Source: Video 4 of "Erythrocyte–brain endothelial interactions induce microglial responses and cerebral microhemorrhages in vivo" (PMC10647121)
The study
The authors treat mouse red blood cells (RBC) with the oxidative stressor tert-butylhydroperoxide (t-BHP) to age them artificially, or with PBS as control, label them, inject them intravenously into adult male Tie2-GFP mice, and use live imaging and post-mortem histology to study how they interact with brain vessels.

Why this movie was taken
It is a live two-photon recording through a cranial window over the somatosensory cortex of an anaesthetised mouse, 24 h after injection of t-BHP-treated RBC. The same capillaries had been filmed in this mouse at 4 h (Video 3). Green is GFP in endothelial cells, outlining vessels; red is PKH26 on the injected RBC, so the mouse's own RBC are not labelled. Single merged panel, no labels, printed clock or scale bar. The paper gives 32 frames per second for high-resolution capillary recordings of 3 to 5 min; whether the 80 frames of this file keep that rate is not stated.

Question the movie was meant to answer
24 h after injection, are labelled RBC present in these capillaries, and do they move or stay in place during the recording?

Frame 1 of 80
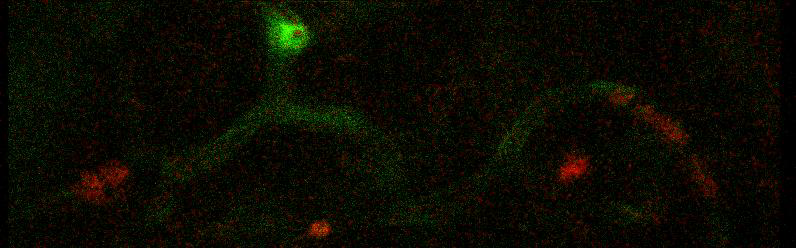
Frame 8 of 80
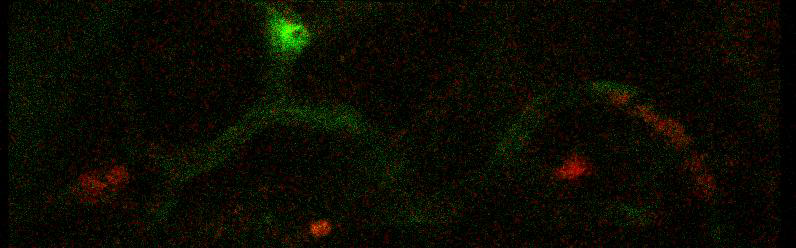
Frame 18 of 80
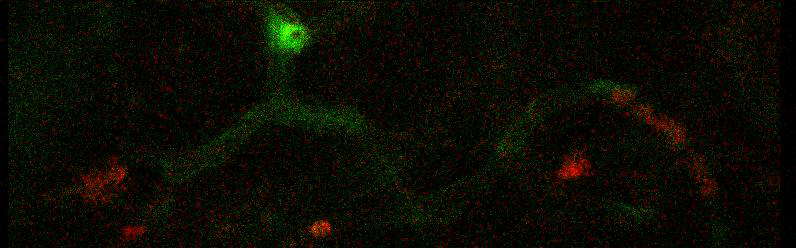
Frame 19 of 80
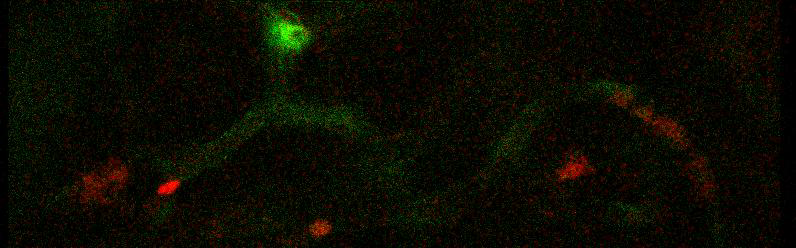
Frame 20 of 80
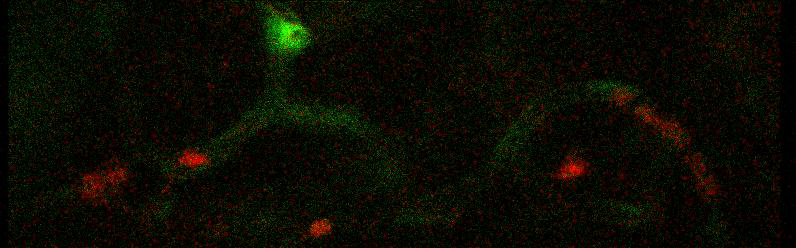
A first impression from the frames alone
Held and freely travelling labelled cells coexist within one small capillary network at 24 h. Seen in frames: the file in the arch's limb and the three compact bodies keep their positions through all 80 frames, while two PKH26-labelled cells cross the fork in a few frames each (18-28 and 71-78). The transits show that the frame interval is long enough to reveal flow. Inference: t-BHP ageing does not give one uniform fate. Cells may differ in membrane damage or phosphatidylserine exposure, or the capillary site may decide who is held. A mixed population with circulating survivors is more informative than simple retention.

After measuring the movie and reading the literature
Labelled red cells both stuck and flowing
A day after damaged, labelled red blood cells were injected, some sit still in or near a patch of small brain vessels while two others stream past; the paper already plots both behaviours, and this clip of about 2.5 seconds cannot show whether the cells or the vessels make the difference.

What cannot be tested comes first. The movie has no plasma dye, no marker of cell damage and only 80 frames, about 2.5 s if the stated 32 frames per second holds. It cannot show why a cell is held, or for how long.

What is seen is as the first reader said. Six of six held red regions, three in the arch's file and three compact bodies, stay put in every frame; the file moves 0.1 px where a test shift of 3 px is recovered. Two labelled cells cross the fork, in frames 18-27 and 71-77, at about 245-315 µm/s by inference, near the paper's 345 µm/s for this group. Two of the three compact bodies have almost no vessel signal around them, so 'within one network' is secure only for the file.

Held and passing cells also appear together in three of five other movies, including the PBS control. There, three bodies stop amid flow and leave after 42, 60 and 62 frames. In the four t-BHP clips, 16 of 16 held regions outlast the clip. So coexistence is not specific to treatment, while the length of the hold may be; but that compares author-chosen clips at unmatched times, with one PBS clip supplying all three holds.

The simplest account is that open branches carry cells and blocked ones hold them. Both cells take the left branch and stem, and neither enters the limb leading to the file. At 4 h nothing labelled moved in this field, and two of six held regions lay on that same route, 1-3 and 4-9 px from the later tracks. The route had opened by 24 h. Against this: two cells may share a route by chance, the file's perfusion is unmeasured, and an open route also suits a batch in which less damaged cells pass.

The reader's claim of no uniform fate holds for these few cells but is not new. The paper plots 6.6% stalled vessels and the velocity of moving cells at 24 h, notes flowing cells beside a stall in Video 5, and marks this field's cleared fork and displaced file in Fig. 2B. Only the two transits go unmentioned. Membrane damage or phosphatidylserine as the cause is plausible from culture work and untested here. Low interest.

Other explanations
1. Cell-to-cell difference in damage or phosphatidylserine (PS) decides who is held (about 15%). For: t-BHP raises annexin-V-positive cells >900% over PBS, which permits a mixed batch; passing cells peak at 105-222 above the median, while held ones peak at 82-149 raw, though depth and dye loss are uncontrolled. Against: in 3 of 3 cases PBS cells also stop beside flowing ones. Not tested.
2. Only brief stalls that end in seconds, as in controls (about 10%). For: 3 of 3 held PBS bodies in Video 1 leave after 42, 60 and 62 frames; most mouse cortical stall events last <8 s. Against: 16 of 16 held red regions in four t-BHP clips (Videos 3, 4, 5, 8: 6, 6, 3, 1; cell nucleus and dim yellow spots left out) stay to the last frame, and 0 of 3 PBS bodies do. That is one PBS clip with holds, at 1 h, chosen by the authors and unmatched in time. The left-cluster site is occupied at 4 and 24 h (Fig. 2B arrow), but about 20 px apart and with area 596 against 1205 px, so perhaps not the same cells.
3. At least one compact body is extravascular or engulfed (about 35%; compatible with any of the above). For: little GFP around 2 of 3 bodies. Against: post-mortem extravasation at 24 h is rare, well under one cell per field on average, p = 0.07 (Fig. 3D); single plane, dim GFP.
4. Drift, repeated frames, noise (below 2%): excluded by checks.
5. Host cells that took up PKH26 (about 3%): untested.

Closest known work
Nearest, opened: PMC10647121 (source). Same cells, mouse line and time; plots stalled-vessel fraction and moving-cell velocity at 24 h, states coexistence for Video 5 at 4 h, and marks this field's cleared fork. Left as new: only that 2 labelled cells cross Video 4, along a route where 2 of 6 regions had been held at 4 h.
PMC10495839 (opened): Bessel two-photon stalls in mouse cortex; stalled and flowing capillaries side by side, most events <8 s. Differs: host-cell shadows, no aged donor cells.
PMC8365766 (opened): same t-BHP treatment, >900% rise in annexin-V-positive RBC; masking PS cuts adhesion to cultured brain endothelium by 78%. Differs: in vitro, no comparison of held with circulating cells.
PMC9767957 (opened; no match for stall terms): sickle-cell two-photon study, not a test.
PMC8906515 (abstract only): a storage-altered subset of red cells is cleared fast after transfusion. Differs: stored blood, no brain capillaries.
PMC7671188 (abstract only): embolus clearance and reperfusion in rat brain.

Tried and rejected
Splices, repeated frames and drift: none. Creep of the file: none, with a synthetic shift as control. Labelled cells entering the right branch or arch: none above noise. Brightness as a damage marker: rejected, as depth, focus and PKH26 loss are uncontrolled. Movers as released held cells: rejected, no held body loses signal. My first draft said PBS cells 'do the same'; narrowed, because 0 of 3 PBS holds but 16 of 16 t-BHP holds last the clip. Literature searches for held against circulating donor red cells in brain capillaries found nothing closer. Videos 6, 7 and 9 not opened (limit of 5).

